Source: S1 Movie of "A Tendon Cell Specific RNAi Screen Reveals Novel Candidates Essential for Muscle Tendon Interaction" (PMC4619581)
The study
The authors knock down genes one by one by RNAi in the tendon cells of Drosophila and examine the dorsal longitudinal muscles (DLMs, a set of indirect flight muscles), their tendon attachment sites and the myotendinous junctions between them in the pupal thorax.

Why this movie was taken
It is part of the description of normal development, in a control pupa without RNAi (sr-Gal4, UAS-myr-mRFP, mhc-tau-GFP/+). The live pupa was imaged by confocal microscopy through the intact cuticle. Green is MHC-tau-GFP, marking the developing DLM myotubes; red is membrane-targeted RFP driven by sr-Gal4, marking tendon cells, here the dorsal-anterior cluster. Two myotubes are followed; yellow arrowheads point to their anterior ends by the tendon cluster. Single panel. Filming began about 18 h 30 min after puparium formation and lasted 3 h 24 min, with Z-stacks every 5 min for about the first hour, then every 4 min. The clock is hr:min from the start of filming. Scale bar 15 µm.

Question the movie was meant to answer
How do the anterior ends of the muscle fibres and the neighbouring tendon cells look and behave over this period, and does anything about their shape or contact change?

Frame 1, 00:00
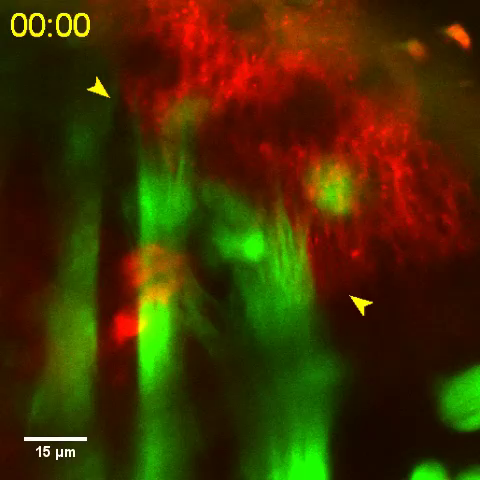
Indirect flight muscle is being built here by two partners that must join end to end. DLM myotubes are syncytial; in other studies they form when myoblasts fuse onto persisting larval muscles, which then split lengthwise. Their ends seek epidermal tendon cells, specified by the transcription factor Stripe, which anchor them to the cuticle. A mature junction links the two cells through integrins and shared extracellular matrix, with the cytoskeleton behind it carrying contraction force. The movie asks how normal myotube tips and tendon cells reshape as this contact is established, giving a baseline for tendon-specific knockdowns.

At about 18.5 h after puparium formation, the myotubes are already long and have reached the anterior tendon cluster. Their ends are not blunt: the two followed myotubes fray into fine, finger-like projections that reach up to or overlap the tendon margin. Tau-GFP binds microtubules, so these streaks probably reflect microtubule-rich processes. Tendon membrane, marked by myr-mRFP, forms a broad, textured sheet without obvious long extensions toward the muscle. This suggests exploratory or early contact rather than a finished junction, although overlap alone cannot prove adhesion. The rounded bodies over the shafts and within the cluster are of uncertain identity, possibly migratory or autofluorescent cells.

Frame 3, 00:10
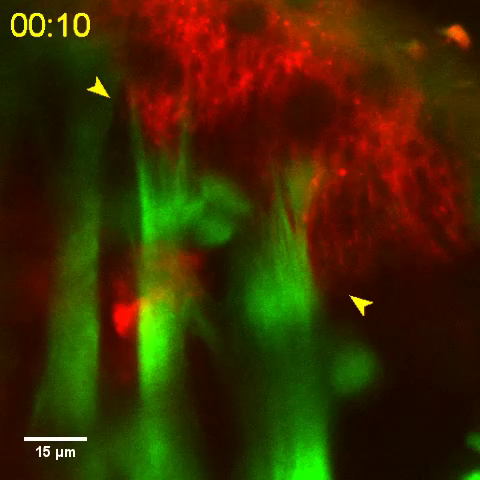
The myotube tips are still exploring the tendon margin, and their processes stand out better than at the start. In the myotube nearer the midline of the cluster's edge, two slender tau-GFP processes persist through the interval; the outer one roughly doubles in contrast but ends within about 1 µm of where it did, so it has not clearly advanced. The other myotube's fine processes can be followed 3–4 µm farther forward, with weak myr-mRFP signal in a cleft between them. That fits early interdigitation of muscle and tendon membranes, but a small focal shift, or the rounded body now lying over this tip, could change how far the processes can be seen. The shafts hold their position, so any advance is probably local, with microtubules and actin extending the tips rather than the whole fibre moving.

The rounded bodies shift and change shape within minutes. One at the cluster moves about 6 µm and now lies over a myotube tip. This supports mobile cells, perhaps haemocytes carrying ingested labelled debris, and argues against fixed parts of the junction.

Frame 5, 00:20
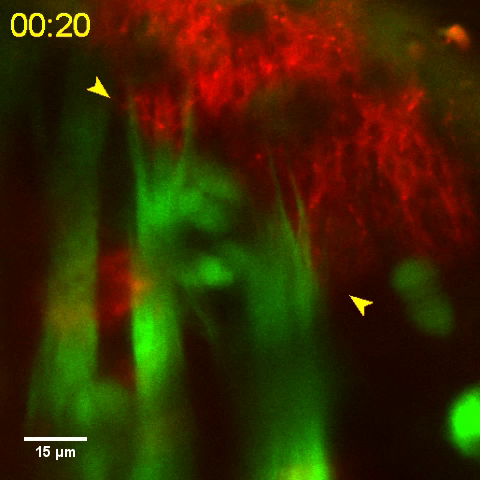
The myotube tips are keeping their forward contacts: the first myotube's outer process and the second myotube's inner prong reach within 1–2 µm of where they did ten minutes ago, and the shafts stay put. The first myotube's inner process is the exception, since it can now be followed several micrometres farther along the tendon margin. Its contrast has risen too, so growth and a focal shift are both possible. Purely exploratory filopodia often turn over within minutes, so the persistence of the others suggests that microtubules, and perhaps early adhesion, are stabilising some processes, though adhesion is not visible here. The second myotube's two prongs now stand out as straight processes about 20 µm long beyond their fork, partly because a rounded body that covered them has moved off. Dim myr-mRFP remains in the cleft between them, which still fits early interdigitation.

Facing that myotube, the tendon membrane looks more like separate strands angled toward the muscle. The tendon cells may be starting to extend processes of their own, but a focal shift could also produce this.

Rounded bodies come and go over the fibres within five minutes, while a pair beside the second myotube barely moves. That fits haemocytes alternately drifting and settling.

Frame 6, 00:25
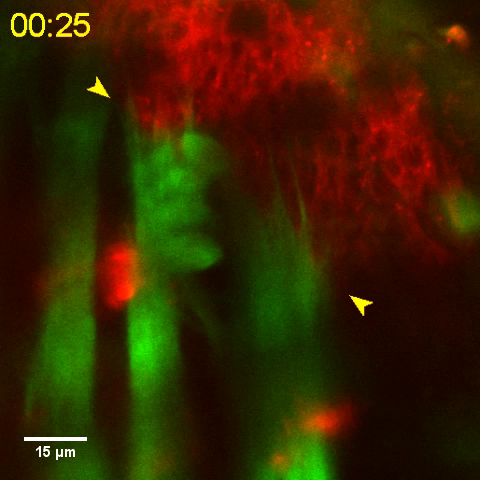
The myotube tips are still holding their contacts. Both followed myotubes keep their paired tau-GFP processes at nearly the same reach, now through about 25 minutes, which strengthens the case that these are stabilised rather than searching filopodia. Between the two processes of the first myotube, its front edge looks notched, with myr-mRFP dipping into the gaps. The second myotube also keeps tendon signal in its cleft. Both fit tendon and muscle membranes starting to interlock, though a lobed body lying over the first tip hides part of that edge.

The tendon strands facing the second myotube now look more like a mesh than they did five minutes ago, so that earlier hint of tendon processes extending was probably focal and remains unproven.

The paired bodies I called settled have gone, along with the brightest one nearby, while mRFP-bright bodies now stand out beside the shafts. Such rapid turnover fits circulating haemocytes, some perhaps carrying engulfed tendon membrane.

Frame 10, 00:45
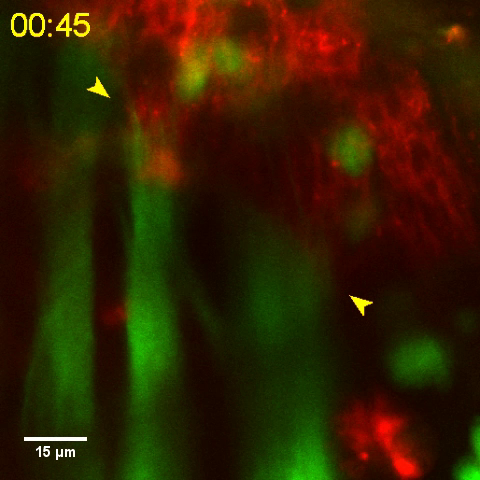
The first myotube is keeping its anchorage site while the loose cells over it clear away. Its outer tau-GFP process still runs to the tendon margin, now about 45 minutes into filming, which supports stabilised contact. The lobed mass separated into several oval bodies that drifted forward over the tendon cluster, uncovering a narrower, tapering tip. The notched, broad front I described at 00:25 was therefore at least partly those bodies, and is weak evidence for interlocking. Tendon myr-mRFP does border the exposed tip, but a compact mRFP-bright body lies over part of it.

The second myotube's whole front has dimmed and blurred, yet its two prongs can still be traced, faint and reaching about as far into the tendon as at 00:25. The fibre is therefore keeping its contact and slipping out of focus rather than retracting.

The oval bodies are filled with GFP and move independently of the fibres. In other work, haemocytes break larval muscle into fragments called sarcolytes and carry them about at pupal stages (PMC12393715), so these are probably muscle fragments or haemocytes that have engulfed them; the mRFP-bright bodies could likewise carry tendon debris.

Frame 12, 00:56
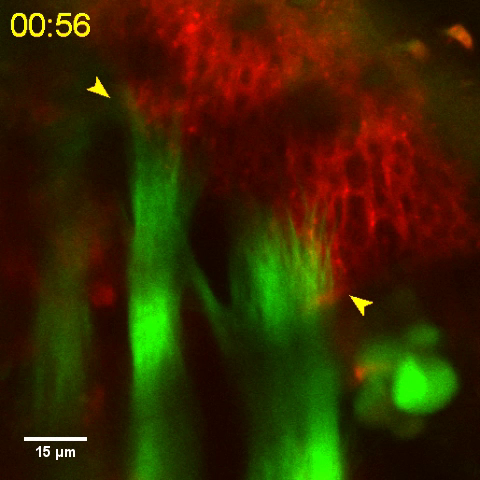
The second myotube has kept its contact: its front now resolves as a brush of many fine, roughly parallel tau-GFP processes, ten or more micrometres long, running into the tendon margin. They appear across the whole tip within one interval, while the fibre brightens and the tendon cells' mesh pattern changes abruptly, so a changed focal plane is the cause, not sudden growth. The long prongs of the first 50 minutes and this brush are then probably different depths of one ragged tip, and "two prongs" undercounted its processes. Tendon myr-mRFP lies between and alongside the outer ones, the best evidence so far for interdigitation, which would enlarge the membrane area available for integrin adhesion. The facing tendon cells look drawn out toward the muscle, supporting the 00:20 hint of tendon processes, though elongation over time is unproven.

The mRFP-bright body has left the first myotube, whose fork at 00:50 held tendon signal between its arms. A thin tau-GFP strand slants between the two myotubes, perhaps a remnant of splitting.

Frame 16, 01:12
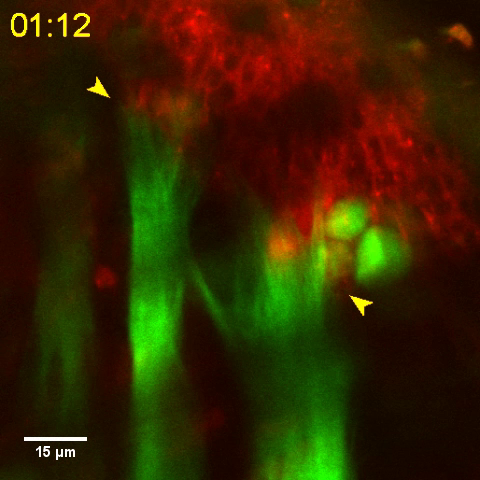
The second myotube is holding an interlocked contact: its fine tau-GFP processes now group into two main bundles, with a wedge of tendon membrane between them. That myr-mRFP wedge persists in every view from 01:00, stronger evidence for interdigitation than the brief overlaps before. The bundles match the prongs seen at 00:20, so processes may be gathering into stable microtubule-rich arms, although focus affects how many can be resolved. The shaft shows no clear shortening.

The first myotube's thin outermost process has dimmed and its visible front lies a few micrometres farther back. A hazy body over the tip's inner side and changing focus make retraction uncertain.

One loose cell beside the second myotube moved about 20 µm forward between 01:04 and 01:08, then stayed beside the tip. It keeps a bright, wedge-shaped GFP inclusion within a dimmer round outline, which favours a haemocyte carrying engulfed muscle over a bare fragment. Whether it crawled or was carried by haemolymph is unclear.

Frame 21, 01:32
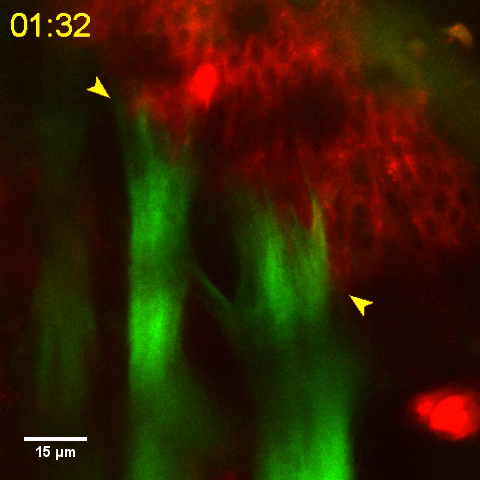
The junctions are consolidating rather than advancing. With the loose cells gone from its front, the second myotube still ends in two tau-GFP bundles around a wedge of tendon membrane, now for over half an hour. That duration argues for a stable interlock, probably backed by integrin adhesion, which this movie cannot show. Hair-thin processes still project from the bundles into the tendon sheet, so some probing may continue. Faint myr-mRFP strands also run back along the tip's outer flank from 01:20 onward, supporting tendon processes reaching toward the muscle, although their growth was not seen.

The first myotube's outer process is visible again from 01:16 and reaches the tendon margin, so the possible retraction at 01:12 was probably focus or obstruction. Tendon signal again dips into its front.

The slanting tau-GFP strand still bridges the myotubes. Loose cells keep turning over: the GFP-filled ones moved forward over the tendon and vanished, while an mRFP-bright body covered the first tip, then shifted about 9 µm in four minutes, consistent with haemocytes.

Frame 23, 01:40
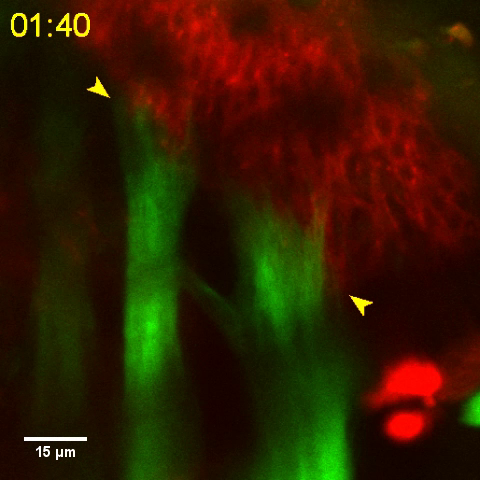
The muscle–tendon contacts are holding, with no clear advance or shortening over these eight minutes. The first myotube gives the better evidence. The mRFP-bright body near its tip shifts a few micrometres, dims and is gone by 01:40, yet myr-mRFP still fills the recess between the myotube's outer process and its inner shoulder. That signal is therefore tendon membrane rather than the loose cell, which supports interlocking here too.

The second myotube keeps its tendon-filled wedge, but its hair-thin outer processes become fainter and its front looks less spiky. Probing processes may be withdrawing or merging into the bundles as the contact matures, but the tendon mesh changes appearance as well, so a focal shift is just as likely.

Beside this shaft, a lobed mRFP-bright mass gives way to two rounded bodies, and a GFP-filled one appears nearby. Clustered haemocytes separating would explain this, as would a new arrival; division is not shown.

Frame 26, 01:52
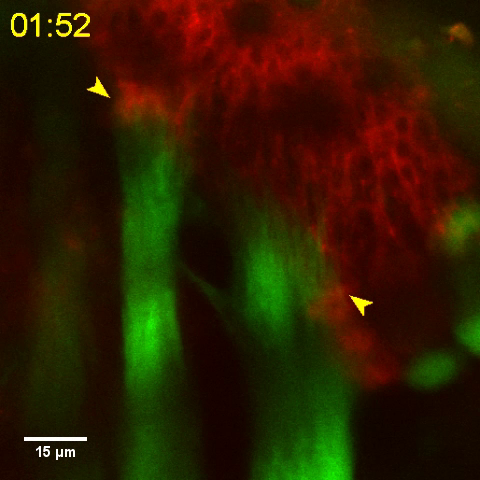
The second myotube keeps its contact, but its tip is less clearly forked. The outer tau-GFP bundle dims and the tendon-filled wedge is harder to separate, while fine myr-mRFP strands run back along the tip's outer flank at 01:44 and 01:48. Their persistence strengthens the case for tendon processes alongside the muscle. The first myotube also looks blunter by 01:52: its outer process and inner shoulder are less distinct, and a compact mRFP band caps the front. Processes may be shortening or merging as the junctions mature, but a focal shift, or a loose cell over the first tip, could look the same. The shafts show no clear shortening.

The two bright mRFP bodies dim by 01:44, and by 01:52 a chain of dim, rounded bodies lines the second shaft up to its tip. These are probably haemocytes moving along the muscle, not new tendon extensions. A GFP-filled oval also moves forward, about 9 µm between 01:48 and 01:52. The slanting strand still bridges the myotubes.

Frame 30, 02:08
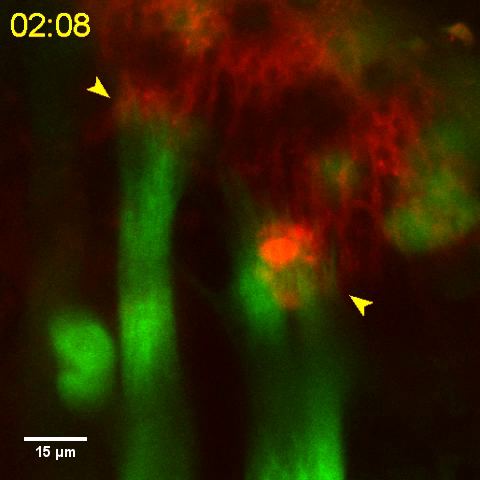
The muscle–tendon contacts are holding while clearance traffic intensifies around them. The first myotube's compact mRFP cap has loosened by 01:56, and tendon membrane again meets its front along an uneven edge. The blunting at 01:52 was at least partly focus or a loose cell, because from 02:00 a tapered outer process again runs forward into the tendon margin. Around the body now covering the second tip, fine parallel tau-GFP processes still reach the tendon at 02:04 and 02:08, so obstruction does not mean withdrawal. Neither shaft clearly shortens. Behind the second tip, a faint lengthwise seam of lower tau-GFP can be made out between its inner and outer bundles by 02:08, about 8 µm long. It could be the start of lengthwise splitting or only a thin place in focus.

The chain along the second shaft disperses within four minutes, supporting mobile cells. A body carrying both labels reaches the tip by 01:56; from 02:00 a very bright mRFP core sits farther forward and stays there, probably in a haemocyte packed with engulfed material. Beside the first shaft, two rounded bodies at 02:04 give way to one bilobed mass over 20 µm long, large enough to suggest a larval muscle fragment, or two abutting phagocytes.

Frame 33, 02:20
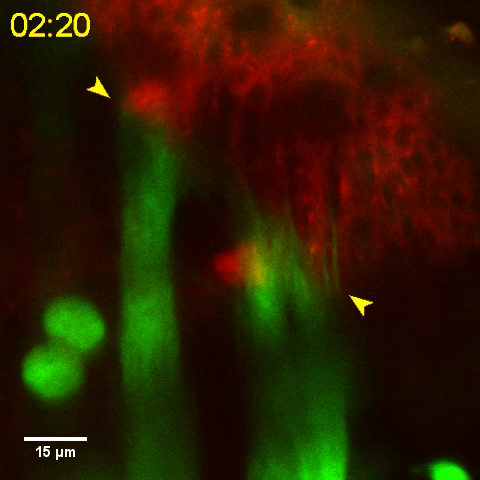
The second myotube has kept its interlocked contact beneath the cell that was covering it, and its body is beginning to part lengthwise. The seam behind its tip persists and deepens: by 02:20 tau-GFP there is down to about half the level of the dimmer flanking bundle. DLMs in other work are still splitting while they interdigitate with tendon cells (PMC7349286), so this is probably an opening split, though focus could contribute. As the mRFP-bright body leaves the tip, a fan of tau-GFP processes emerges, still reaching the tendon. Along its outer flank, hair-thin processes some 15–20 µm long alternate with myr-mRFP strands. This is among the clearest evidence yet for interdigitation, and it weakens the 01:40 idea that these processes were withdrawing. Their sharper appearance probably reflects unmasking and focus, not new growth. Neither shaft clearly shortens.

A compact mRFP-rich cap builds again over the first tip from 02:16. Because a similar cap loosened earlier, a visiting cell is as likely as tendon membrane thickening there.

The bilobed mass gives way by 02:12 to two rounded bodies about 14 µm across, which stay paired. The mRFP-bright body at the second tip, if the same one, shifts about 14 µm to its inner side after 02:16, consistent with haemocyte traffic.

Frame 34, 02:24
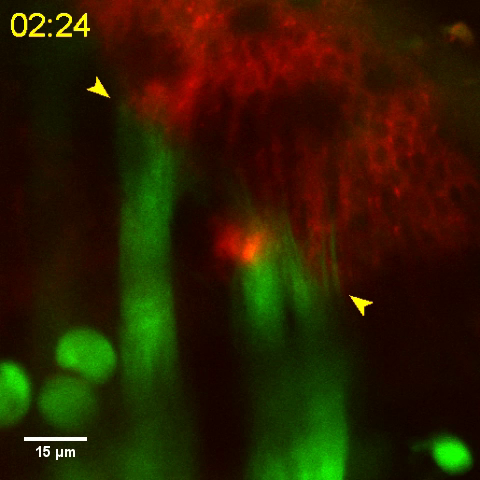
The second myotube is holding its interlocked contact while the split behind its tip opens further. In these four minutes the dark cleft lengthens from about 8 to 15 µm or more, and its front end moves a few micrometres closer to the tip, while the fan of tau-GFP processes, the hair-thin outer ones and the tendon strands between them keep their arrangement and reach. The attachment is therefore being maintained as the fibre divides, rather than renewed by probing. The thin strand between the two myotubes has almost faded out, much more than the shafts have dimmed, which fits the myotubes separating, although it may have left focus. Neither shaft shortens.

At the first tip, the compact mRFP cap softens into the uneven tendon edge. This second loosening favours a visiting cell or focus over lasting tendon thickening, though both remain possible. The mRFP-bright body at the second tip moves about 4–5 µm forward.

The two rounded GFP-filled bodies move about 8 µm back along the first shaft as a pair, while a GFP-filled body lateral to the second shaft moves about 5 µm forward, together with its short tail. These opposite movements against stationary muscles rule out whole-tissue drift and fit haemocytes, the tail perhaps being a cell process.

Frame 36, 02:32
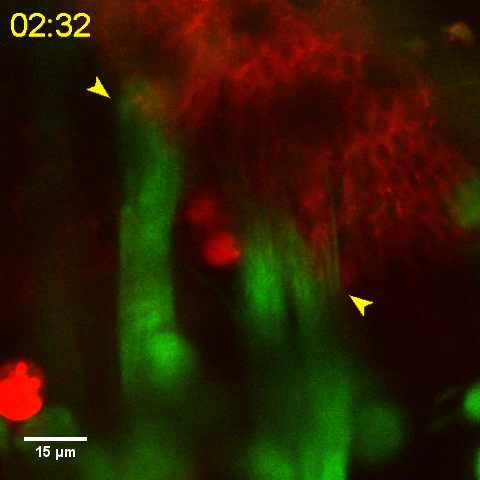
The second myotube is keeping its interlocked attachment as its lengthwise cleft holds open: a dark gap about 15 µm long now runs behind the tip, keeps its place between the inner and outer bundles, and ends just short of the tendon contact. The tau-GFP fan and hair-thin outer processes still alternate with tendon strands in front of it, and the shaft does not shorten. The two-lobed mRFP body at its inner side gives way to two separate rounded bodies between the myotubes, so it was probably two cells, and the tendon contact beneath persists without them.

At the first tip, the mRFP cap fades while hazy tau-GFP, mixed with some mRFP, appears about 5 µm farther forward. The outer process may be reaching alongside tendon membrane, but a visiting cell or focus could look the same.

Clearance traffic continues. The paired GFP-filled bodies shift onto the first shaft and overlap, leaving one rounded body over its inner edge. A newly arrived cell lateral to it holds a lobed, intensely mRFP-positive mass inside a dimmer round outline, strongly suggesting a phagocyte filled with tendon-derived material. The tailed cell advances steadily, about 13 µm in eight minutes, and its fine, now forked processes travel with it, which favours a living haemocyte over debris.

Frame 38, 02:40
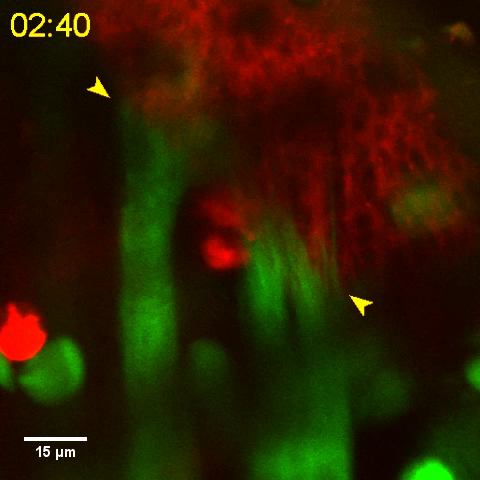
The second myotube is keeping its interlocked attachment while its split deepens: tau-GFP in the cleft falls to well under half of the flanking bundles, and its front end creeps forward, so the two halves now meet mainly near the tip. Its tau-GFP fan still reaches the tendon and tendon membrane still alternates with the outer hair-thin processes. The neighbouring myr-mRFP mesh shows long strands parallel to the muscle, but its overall alignment is no stronger than in earlier views, so the tendon cells are oriented along the muscle axis without having visibly elongated further. Neither shaft shortens.

At the first tip, the hazy mixed signal broadens at 02:36, then lies deeper over the tendon and apart from the outer process by 02:40. A visiting cell or focus now explains it better than the reaching process I suggested at 02:32.

The phagocyte-like cell with the lobed mRFP mass and a GFP-filled neighbour advance together about 13–14 µm, suggesting adhesion or shared flow. The GFP body on the first shaft leaves its edge and dims, whereas the two mRFP bodies between the myotubes barely move, so they are probably settled beside the second tip.

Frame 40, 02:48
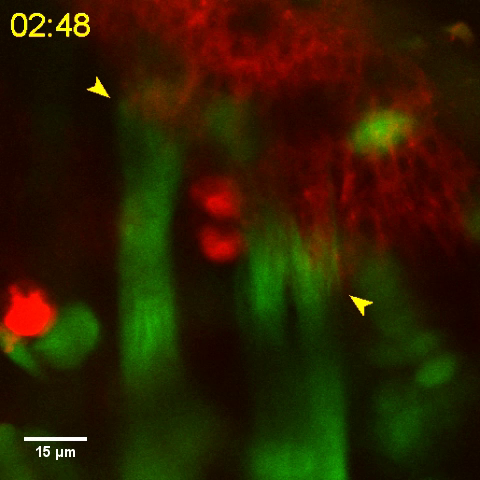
The second myotube is keeping its interlocked attachment, and its cleft is now a dark gap nearly 20 µm long with little tau-GFP left inside, while the bundles on both sides stay bright and joined at the tip. That steady opening in one place, while the tendon outlines hardly change, makes a real lengthwise split likelier than a focal effect. The tau-GFP fan ends where it did, with myr-mRFP between and over its outer processes. The neighbouring tendon mesh resolves into slender strands directed toward the muscle, but no single strand can be followed growing and the mesh is no more aligned than before, so further elongation is not shown.

The first myotube does not shorten. Fine lengthwise tau-GFP streaks appear in its shaft from 02:44, probably aligned microtubule bundles coming into focus; the shallow dark lines between them could also be an early split. A hazy GFP-filled body separates from its tip's inner side, another visiting cell rather than a muscle process.

Traffic is selective: a GFP-filled oval crosses the tendon by about 20 µm in eight minutes, while the mRFP-bright pair between the myotubes barely moves. The mRFP-packed cell and its GFP-filled neighbour still advance in contact, 6–9 µm, favouring adhesion between phagocytes.

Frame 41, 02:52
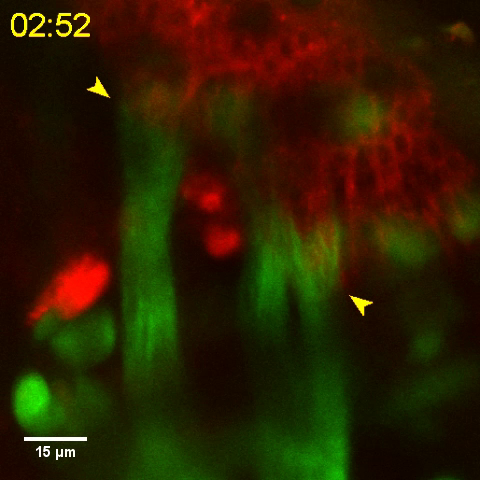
The second myotube is keeping its interlocked attachment, with tau-GFP processes and myr-mRFP still mixed along its outer bundle. Neither shaft shortens. The tendon cells beside it now show a ladder of long strands joined by cross-links, with small closed rings just in front. Some of the strands I described at 02:48 are therefore probably side borders of drawn-out tendon cells rather than separate thin processes. The cells still appear elongated toward the muscle, but the clearer outlines could come from a focal shift.

The lengthwise streaks in the first shaft persist and sharpen, supporting aligned microtubule bundles.

The mRFP-packed cell advances about 12 µm and changes from a lobed mass to an elongated body with a tapered rear, consistent with a haemocyte crawling, or deforming in flow. Its GFP-filled neighbour shifts only about 4 µm, so they touch but no longer move as a unit, weakening the adhesion reading. Behind them appears a bright GFP inclusion within a dimmer rounded outline, probably another loaded phagocyte.

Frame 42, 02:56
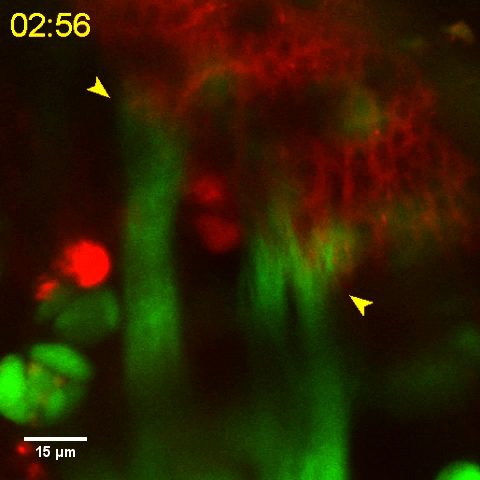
The second myotube is keeping its interlocked attachment, with a jagged tau-GFP front and myr-mRFP strands woven through its outer bundle. The neighbouring tendon cells retain their drawn-out, ladder-like borders, so that elongated arrangement now persists across successive views. Neither shaft shortens. The first shaft's lengthwise streaks blur within four minutes while the fibre holds its place, so a focal change is likelier than microtubule loss.

The clearest change is in the clearance cells. Where one bright inclusion was visible, a rounded body about 20 µm across now shows several separate GFP-filled ovals with small mixed-label granules between them. This strongly favours a haemocyte packed with muscle fragments, and perhaps some tendon material, although rotation or focus probably revealed the contents rather than new engulfment. The mRFP-packed cell advances about 6 µm and loses its elongated form: a round mass now leads a smaller, detached-looking piece. They may be separate inclusions in one phagocyte, since no outer membrane is visible.

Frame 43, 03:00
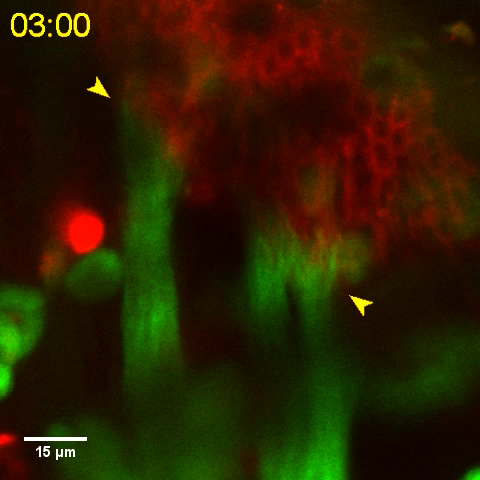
The second myotube is keeping its interlocked attachment, and its front now resolves as an even comb of fine tau-GFP processes with myr-mRFP strands between the outer ones. A mixed-label rounded body sits against its outer flank, so not all the overlap there need be junction. The first tip tapers to its outer process, with tendon membrane following the slanted inner edge, again supporting close apposition. The lengthwise streaks in its shaft return, confirming that the blur at 02:56 was focal. Neighbouring tendon cells show closed, ring-like outlines as well as long borders, so further elongation is not shown. Neither shaft shortens.

The mRFP pair between the myotubes has almost vanished, so those cells were only temporarily settled. The mRFP-packed body rounds up and advances about 7 µm, with its smaller piece and GFP-filled neighbour moving 7–10 µm forward too. This renewed joint movement suggests loose adhesion or shared flow. The multi-inclusion phagocyte, if the same cell, moves about 13 µm forward and outward.

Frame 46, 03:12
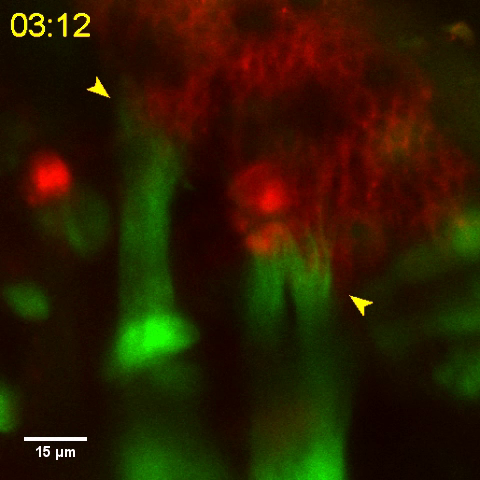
The second myotube is keeping its interlocked attachment. The mixed-label body leaves its outer flank by 03:04, yet tau-GFP processes and myr-mRFP strands still alternate there through 03:12, so much of that overlap is probably junction rather than visiting cell. Long tendon borders again point toward the muscle, without traceable growth. The first myotube's outer process dims by 03:12, probably from focus, and neither shaft clearly shortens.

The bright band across the first shaft is probably not a contraction or swelling: a separate GFP-rich body approaches from beside the shaft at 03:04, lies across it by 03:08, then moves about 5 µm forward and brightens. A muscle fragment or loaded haemocyte would fit.

The mRFP-packed body and its GFP-filled neighbour stay nearly still until 03:08, then move about 15 µm forward together in four minutes, supporting loose adhesion or shared flow. An mRFP-rich body gathers between the myotubes, and by 03:12 two lie at the second tip's inner side, perhaps returning cells.

